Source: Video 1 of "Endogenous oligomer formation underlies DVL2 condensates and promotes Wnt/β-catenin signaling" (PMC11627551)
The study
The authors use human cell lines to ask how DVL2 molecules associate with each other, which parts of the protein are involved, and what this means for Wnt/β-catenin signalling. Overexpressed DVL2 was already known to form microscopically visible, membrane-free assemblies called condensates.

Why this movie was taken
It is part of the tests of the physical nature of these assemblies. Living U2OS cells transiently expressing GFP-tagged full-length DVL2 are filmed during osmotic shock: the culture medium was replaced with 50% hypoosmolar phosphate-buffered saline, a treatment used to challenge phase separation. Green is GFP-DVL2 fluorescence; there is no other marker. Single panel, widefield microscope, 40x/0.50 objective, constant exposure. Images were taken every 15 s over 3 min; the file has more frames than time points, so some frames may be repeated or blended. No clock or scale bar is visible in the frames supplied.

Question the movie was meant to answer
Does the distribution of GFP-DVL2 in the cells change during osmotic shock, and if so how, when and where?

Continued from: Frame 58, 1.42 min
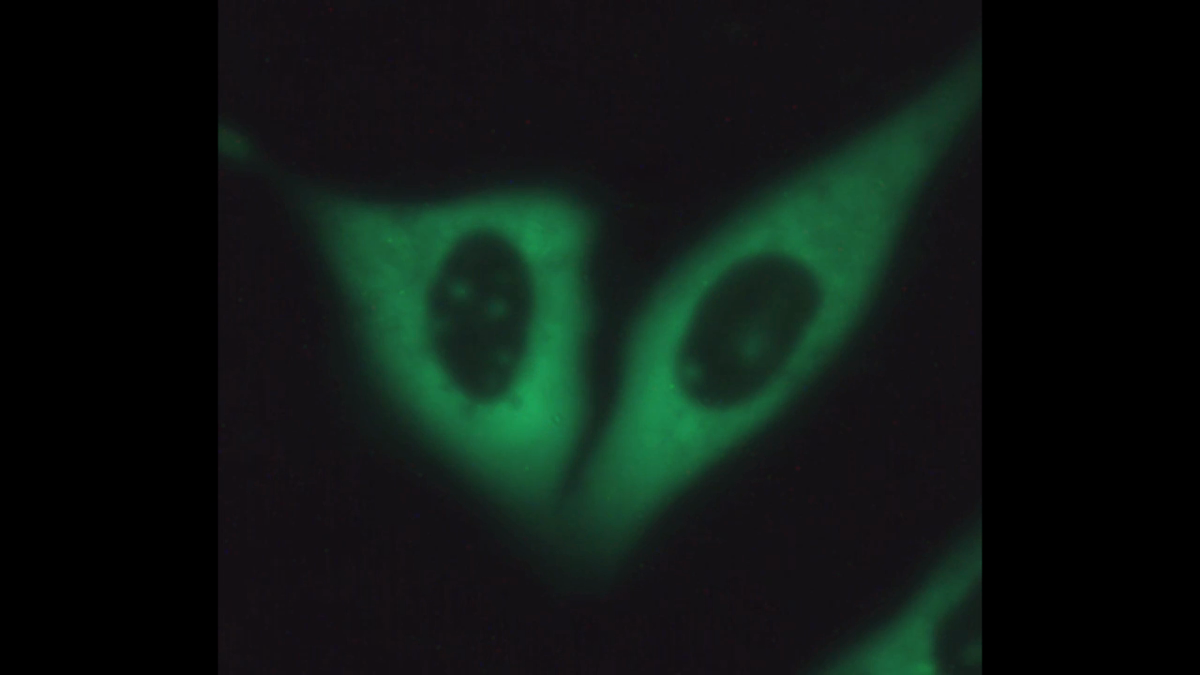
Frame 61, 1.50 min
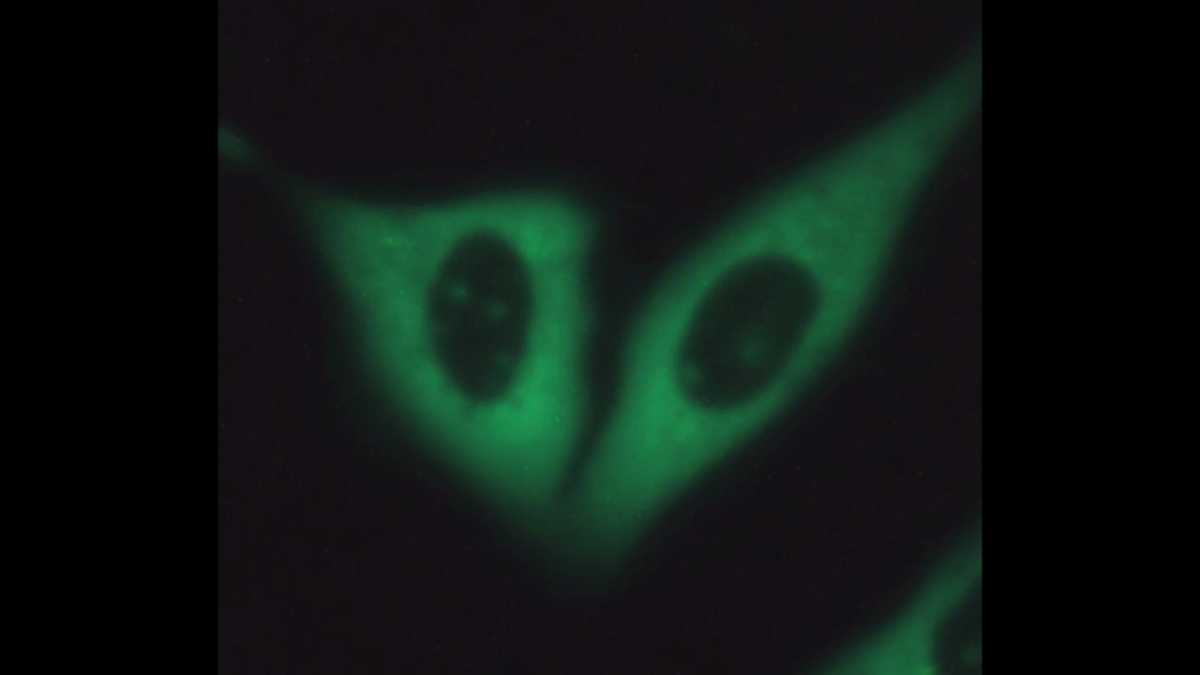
GFP-DVL2 remains dispersed in what appears to be a new exposure, about 30 s after the assemblies had mostly emptied. No cytoplasmic puncta re-form, and the weak gradient where the large body stood flattens only slightly further, so the cells show no sign yet of regaining the concentration needed for assembly.

The nuclear specks fade further without disappearing. Two in one nucleus stay distinct after losing an eighth to a fifth of their contrast, while the central and border specks of the elongated cell's nucleus lose about 30%. The cytosol dims by only 3-4% and the nuclear borders stay quite sharp, so this favours slow release of DVL2 over fixed cytoplasm-filled folds, although a small focus change could add to it.

The cytosol's slight dimming affects both whole cells. Without new puncta, this is not DVL2 reassembling. Bleaching is a likely cause, and continued water entry could contribute, but the cell outlines do not clearly widen. The nuclei do not brighten, so the lost cytosolic signal has not visibly moved there.

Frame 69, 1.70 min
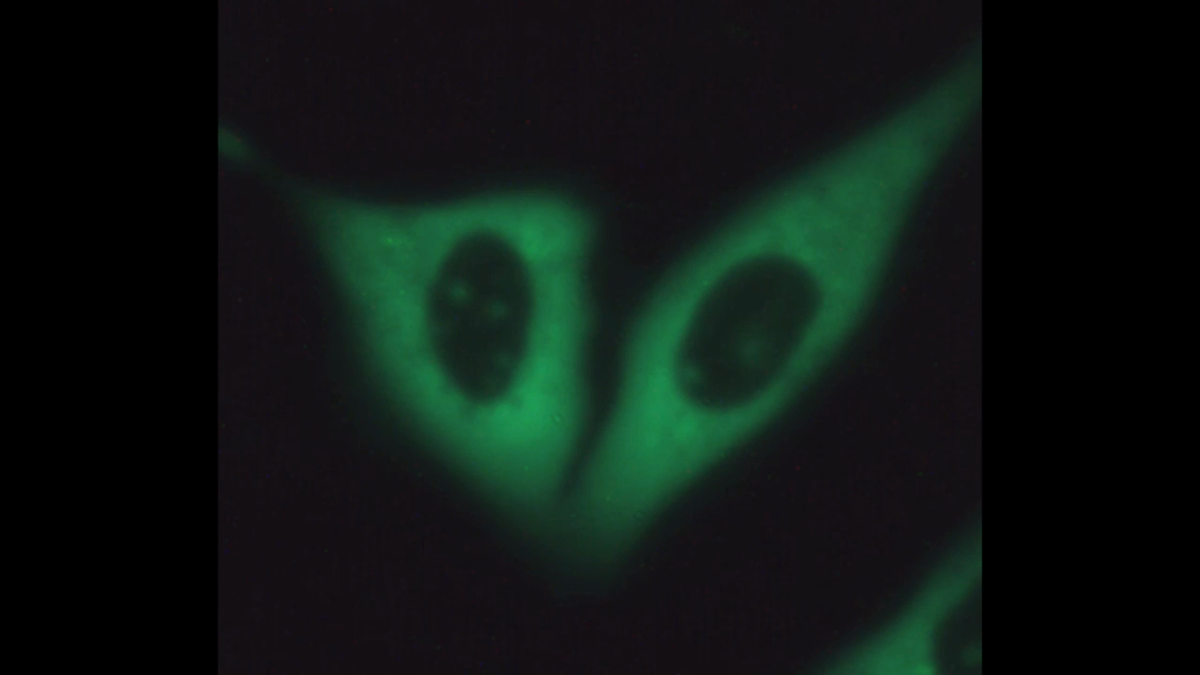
GFP-DVL2 stays dispersed through the cytoplasm of all three cells, with no visible change over these 12 s. No puncta re-form, the cytosol neither dims further nor brightens, and the cell and nuclear outlines stay in place. Even the faintest nuclear specks do not move, so this is most likely the 1.50 min exposure repeated. It therefore cannot show that the dispersed state is stable, or whether bleaching or further dilution caused the earlier slight dimming.

Two specks are distinct in one nucleus, and the elongated cell's nucleus has a weak central speck and another near its border. Their slow fading in the earlier new exposures suggests that DVL2 is leaving them late. A remnant held by tighter contacts would also fit those that persist, and without a nuclear or membrane marker a changing fold of the nuclear envelope cannot be excluded.

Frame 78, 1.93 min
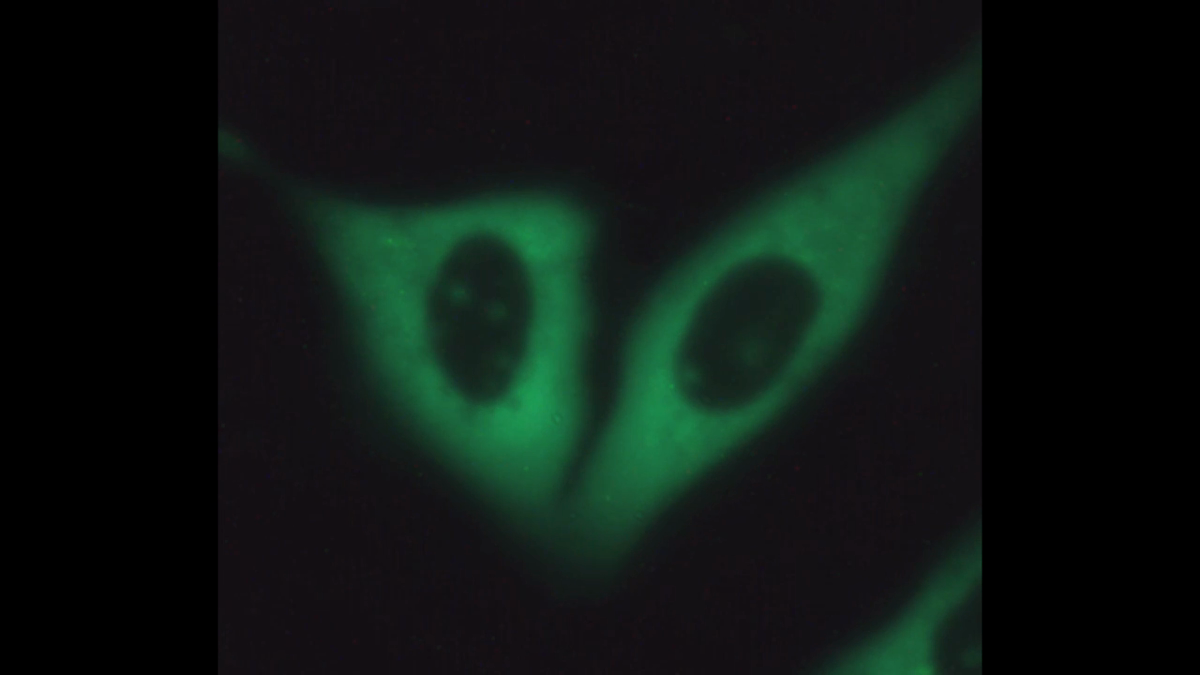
GFP-DVL2 stays dispersed in what appears to be a new exposure, now about 45 s after most assemblies had emptied. No cytoplasmic puncta re-form in either whole cell or the partial third. Dispersal is therefore more than a momentary dip, and the cells show no sign of regaining the concentration needed for assembly.

The cytosol is slightly dimmer again, by 1-2%, without new puncta or brighter nuclei to account for the loss. Bleaching by repeated exposure is the simplest explanation; further dilution remains possible, but the cell outlines do not clearly widen. The small dark gaps at one nuclear border change shape slightly, as mobile organelles that exclude DVL2 might.

The faint specks over both nuclei fade faster than the cytosol. The upper one of the two distinct specks loses about 7%, its lower neighbour and the central speck of the elongated cell's nucleus nearly 20%, and the speck near that nucleus's border about a third. This fits continued slow release of DVL2 from them better than fixed, cytoplasm-filled nuclear folds, which should follow the cytosol.

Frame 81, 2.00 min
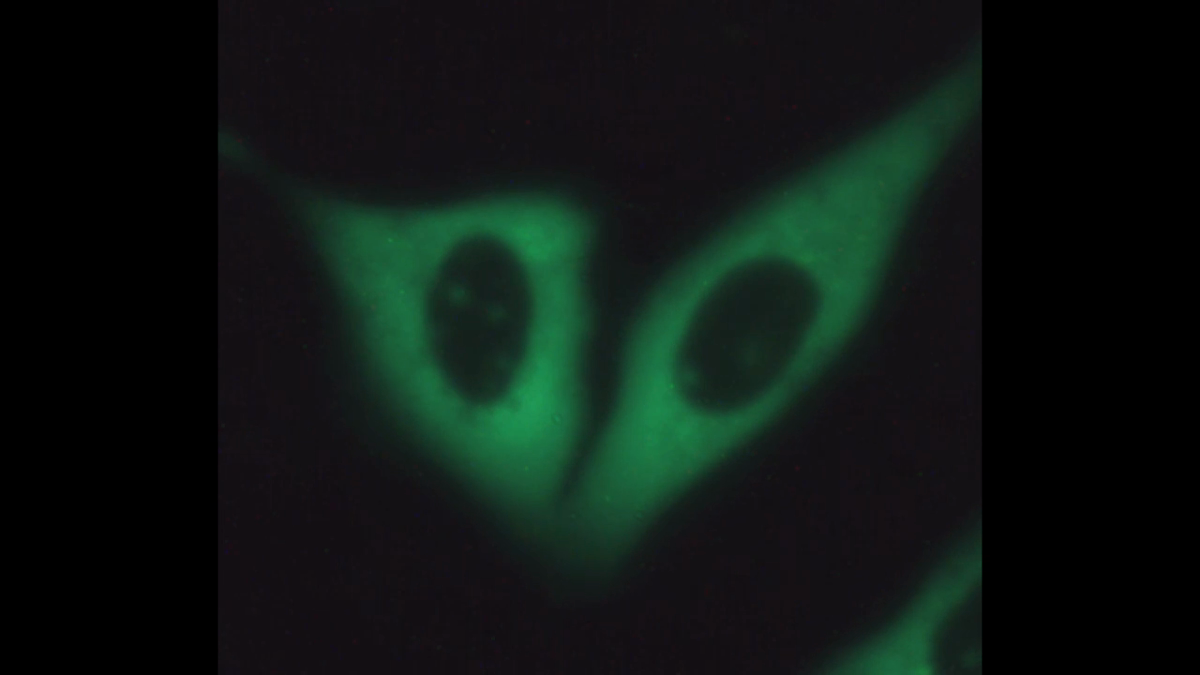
GFP-DVL2 stays dispersed in the cytoplasm of all three cells through what appears to be another new exposure, now about a minute after most assemblies had emptied. No puncta re-form, even where the large body once stood. The cytosolic signal hardly changes, so the dissolved pool is holding. If the cells have begun to pump out ions and water to recover volume, as many cells do over minutes after such a shock, they have not yet brought DVL2 back to the concentration needed for assembly.

The specks over the nuclei weaken more than the surrounding cytosol, most clearly the central and border ones in the elongated cell's nucleus, which lose about a quarter of their contrast. In the other nucleus the upper of the two distinct specks loses about a tenth, while the lower barely changes. This continues to favour slow release of DVL2, though a slight focus change would also weaken such faint structures. The nuclei do not brighten, and neither cell visibly widens.

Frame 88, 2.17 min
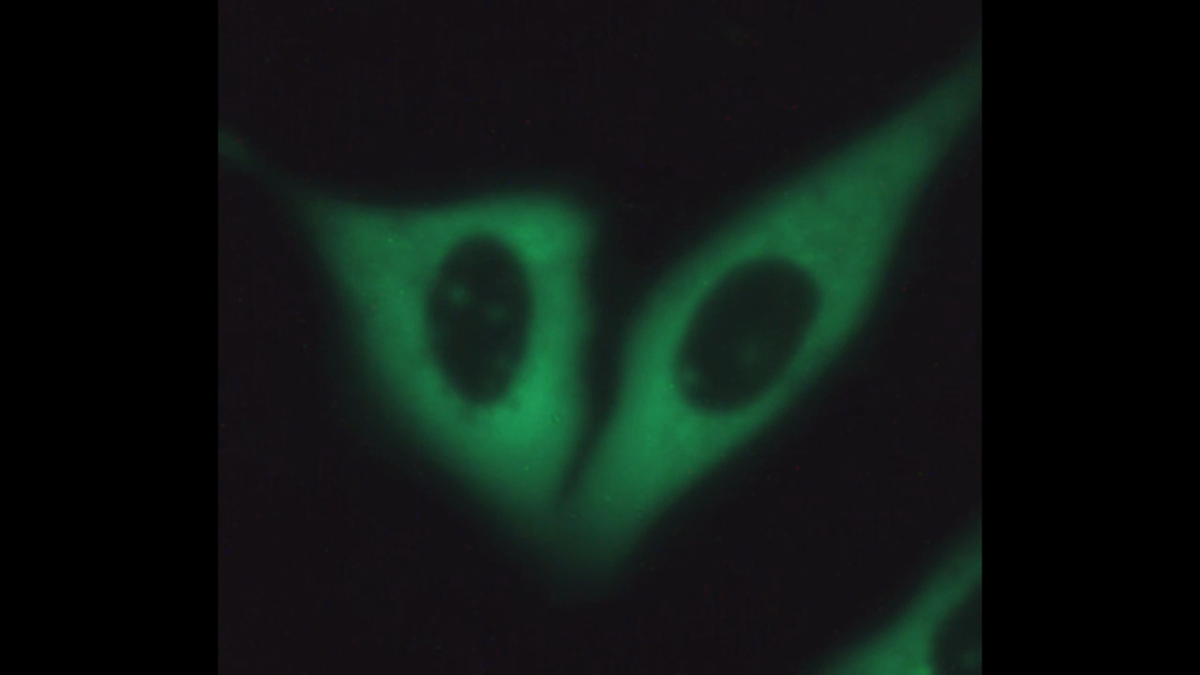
GFP-DVL2 stays dissolved in the cytoplasm of all three cells, with no visible change over these 10 s. No puncta re-form, the cytosolic signal neither dims nor brightens, and the nuclei stay dark within unchanged borders. The faint specks over both nuclei and the small dark gaps beside one of them also keep their exact places, so this is most likely the 2.00 min exposure repeated. It therefore adds nothing on how stable the dispersed state is, or on whether the cells have begun to recover volume.

The specks remain the only visible exception to dispersal. Both are still recognisable in one nucleus, as are the weak central and border specks in the elongated cell's nucleus. Because this is probably the same exposure, their presence neither supports nor weakens the slow release suggested by their earlier fading. Continued fading in new exposures with sharp nuclear borders would support release; persistence would favour nuclear folds or tightly held DVL2.

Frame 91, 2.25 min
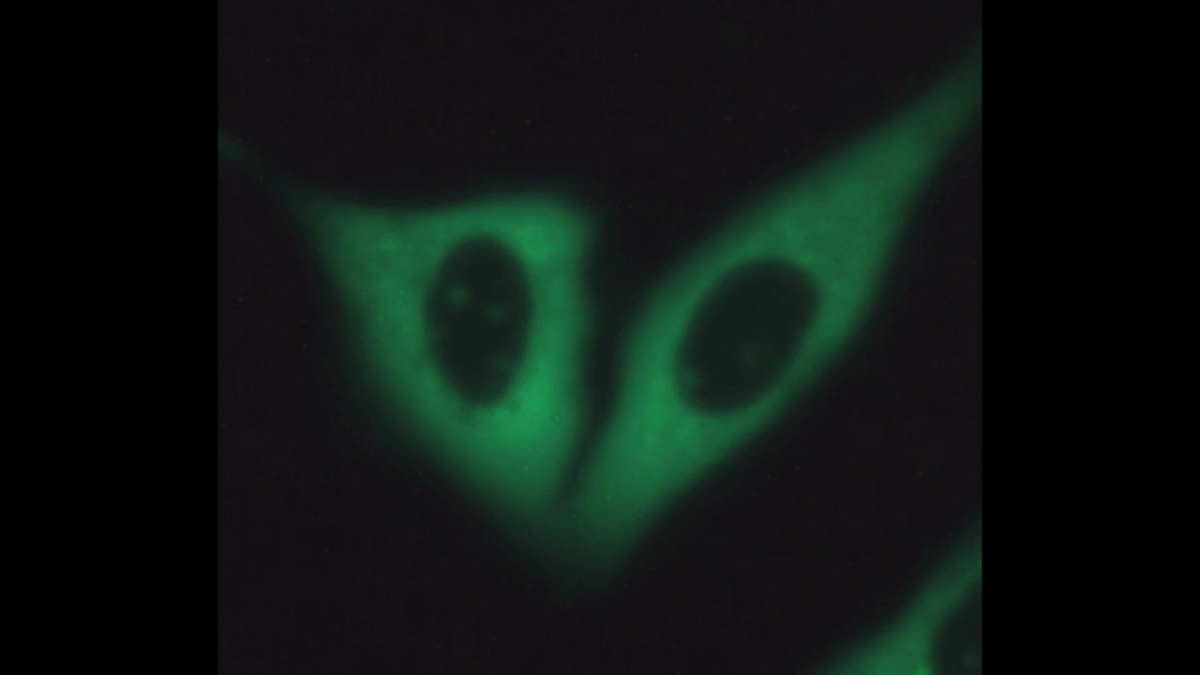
GFP-DVL2 stays dissolved in the cytoplasm of all three cells in what appears to be a new exposure, about 75 s after most assemblies had emptied. No puncta re-form, either in the thin processes, where release came first, or beside the nucleus where the large body stood. The cytosolic signal is almost unchanged, so any recovery of volume has not yet restored the conditions that DVL2 needs to assemble.

The central speck in the elongated cell's nucleus is now barely visible, and the one near its border is weaker. In the neighbouring nucleus both specks remain, the upper one clearly. With the nuclear borders still sharp, this modestly favours slow DVL2 release from some specks, while the persistent one could be a cytoplasm-filled fold or a tightly held remnant. The small dark gaps beside that nucleus shift slightly in shape, as organelles excluding DVL2 might. The nuclei stay dark and neither cell clearly widens.

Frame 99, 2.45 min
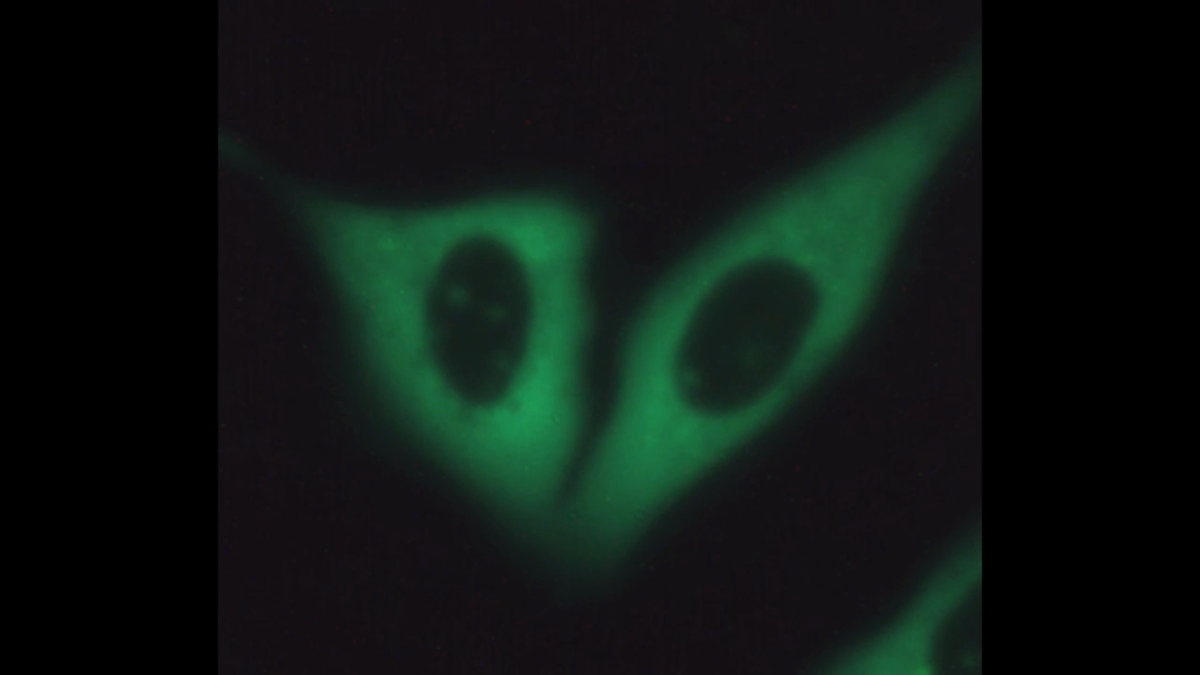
GFP-DVL2 stays dissolved in the cytoplasm of all three cells, with no visible change over these 12 s. No puncta re-form, the cytosolic signal holds its level, the nuclei stay dark and the cell outlines do not move. The small dark gaps beside one nucleus also keep their exact shapes, so this is most likely the 2.25 min exposure repeated, and it adds no new evidence that dispersal is stable or that the cells are recovering volume.

The two distinct specks in one nucleus are unchanged. The central speck in the elongated cell's nucleus looks marginally clearer, but in a repeated exposure this is flicker rather than DVL2 returning, and it sets the limit on how small a change in these specks can be trusted. The speck is still weaker than at 2.00 min, so slow DVL2 release from it remains likely, while the steadier specks could be tightly held DVL2 or cytoplasm-filled nuclear folds.

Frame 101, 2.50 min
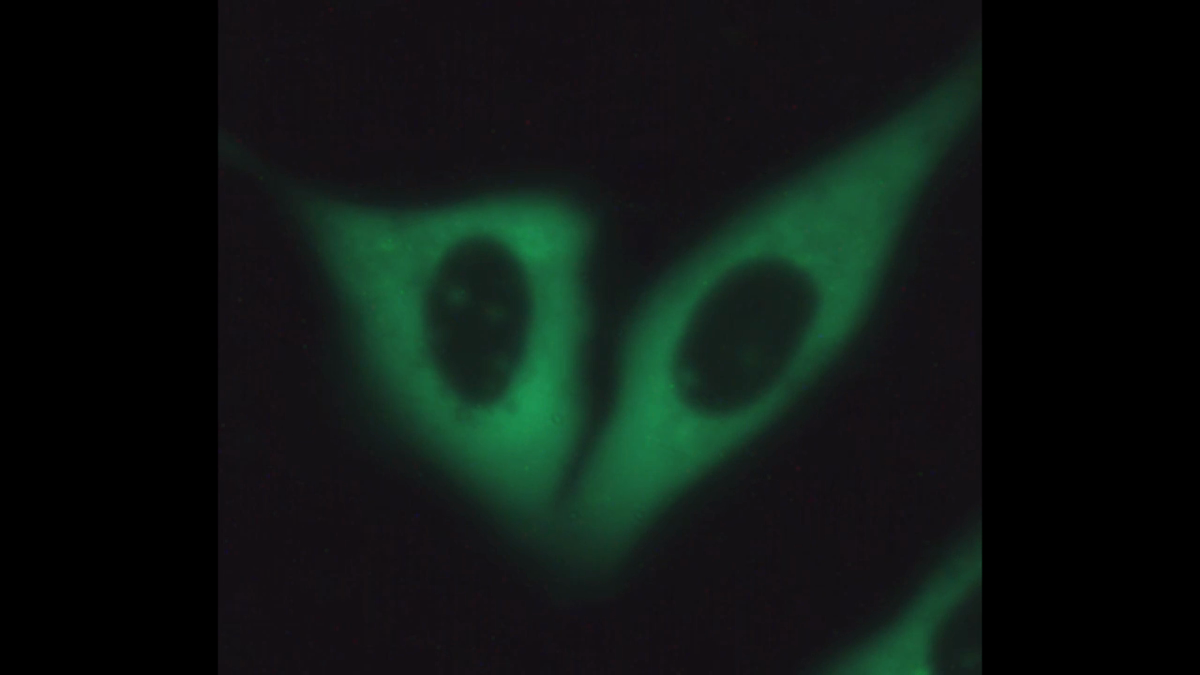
GFP-DVL2 stays dissolved in the cytoplasm of all three cells in what appears to be a new exposure, now about 90 s after most assemblies had emptied. No puncta re-form around the nuclei, in the processes or where the large body stood. DVL2 thus remains below the conditions it needs to assemble into visible bodies, and any volume recovery has not yet reversed this.

The cytosol changes little, with at most a trace of dimming that bleaching could explain. The small dark gaps under one nucleus alter slightly in shape, as mobile organelles that exclude DVL2 might. In that nucleus the upper speck persists and the lower one is a little fainter, while the central speck in the elongated cell's nucleus is barely detectable. These differences are hardly larger than earlier flicker, so they do not separate slow DVL2 release from a tightly held remnant or nuclear folds. The nuclei stay dark, and swelling remains undemonstrated.

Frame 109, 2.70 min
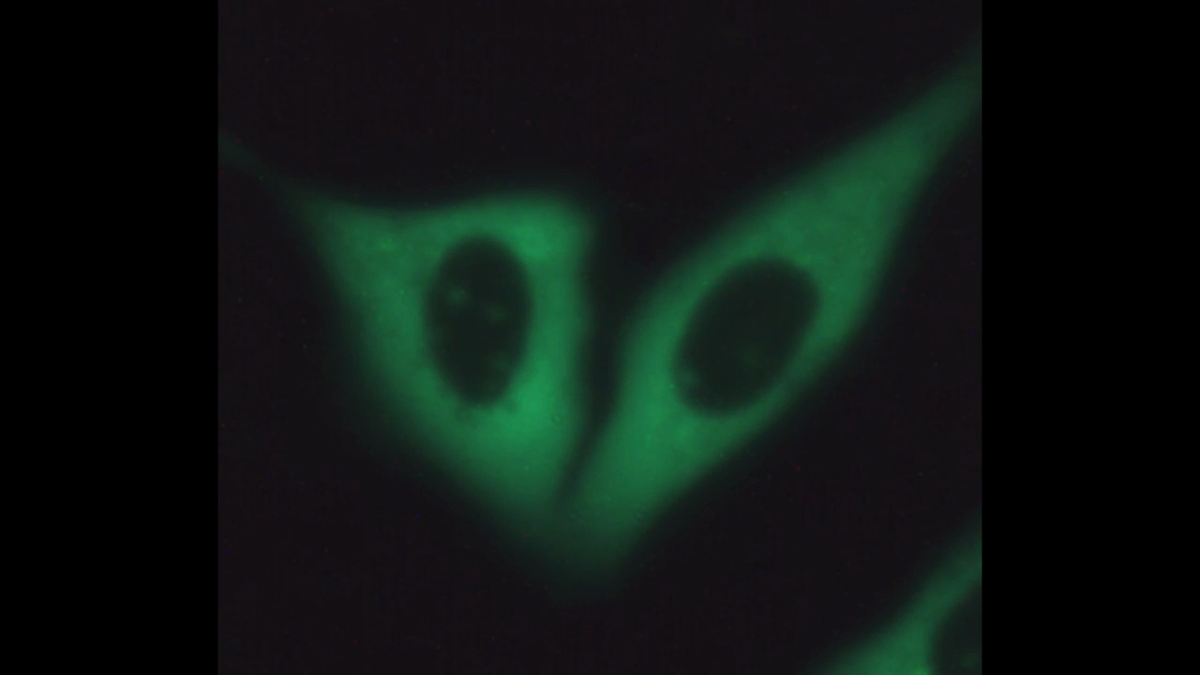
GFP-DVL2 stays dissolved in the cytoplasm of all three cells, with no visible change over these 12 s. No puncta re-form around the nuclei or in the processes, the cytosolic signal holds its level, and the nuclei stay dark. The faint nuclear specks and the small dark gaps under one nucleus also keep their places, so this is most likely the 2.50 min exposure repeated and adds no new evidence on the stability of the dispersed state or on volume recovery. The lower of the two main specks in that nucleus is still recognisable, so its slight fading at 2.50 min should not be read as DVL2 release.

What remains untested is reassembly. The earlier loss of puncta showed that DVL2 contacts can be undone within tens of seconds, but whether the dissolved protein can still condense would require the cells to regain volume or the medium to be returned to normal osmolarity.

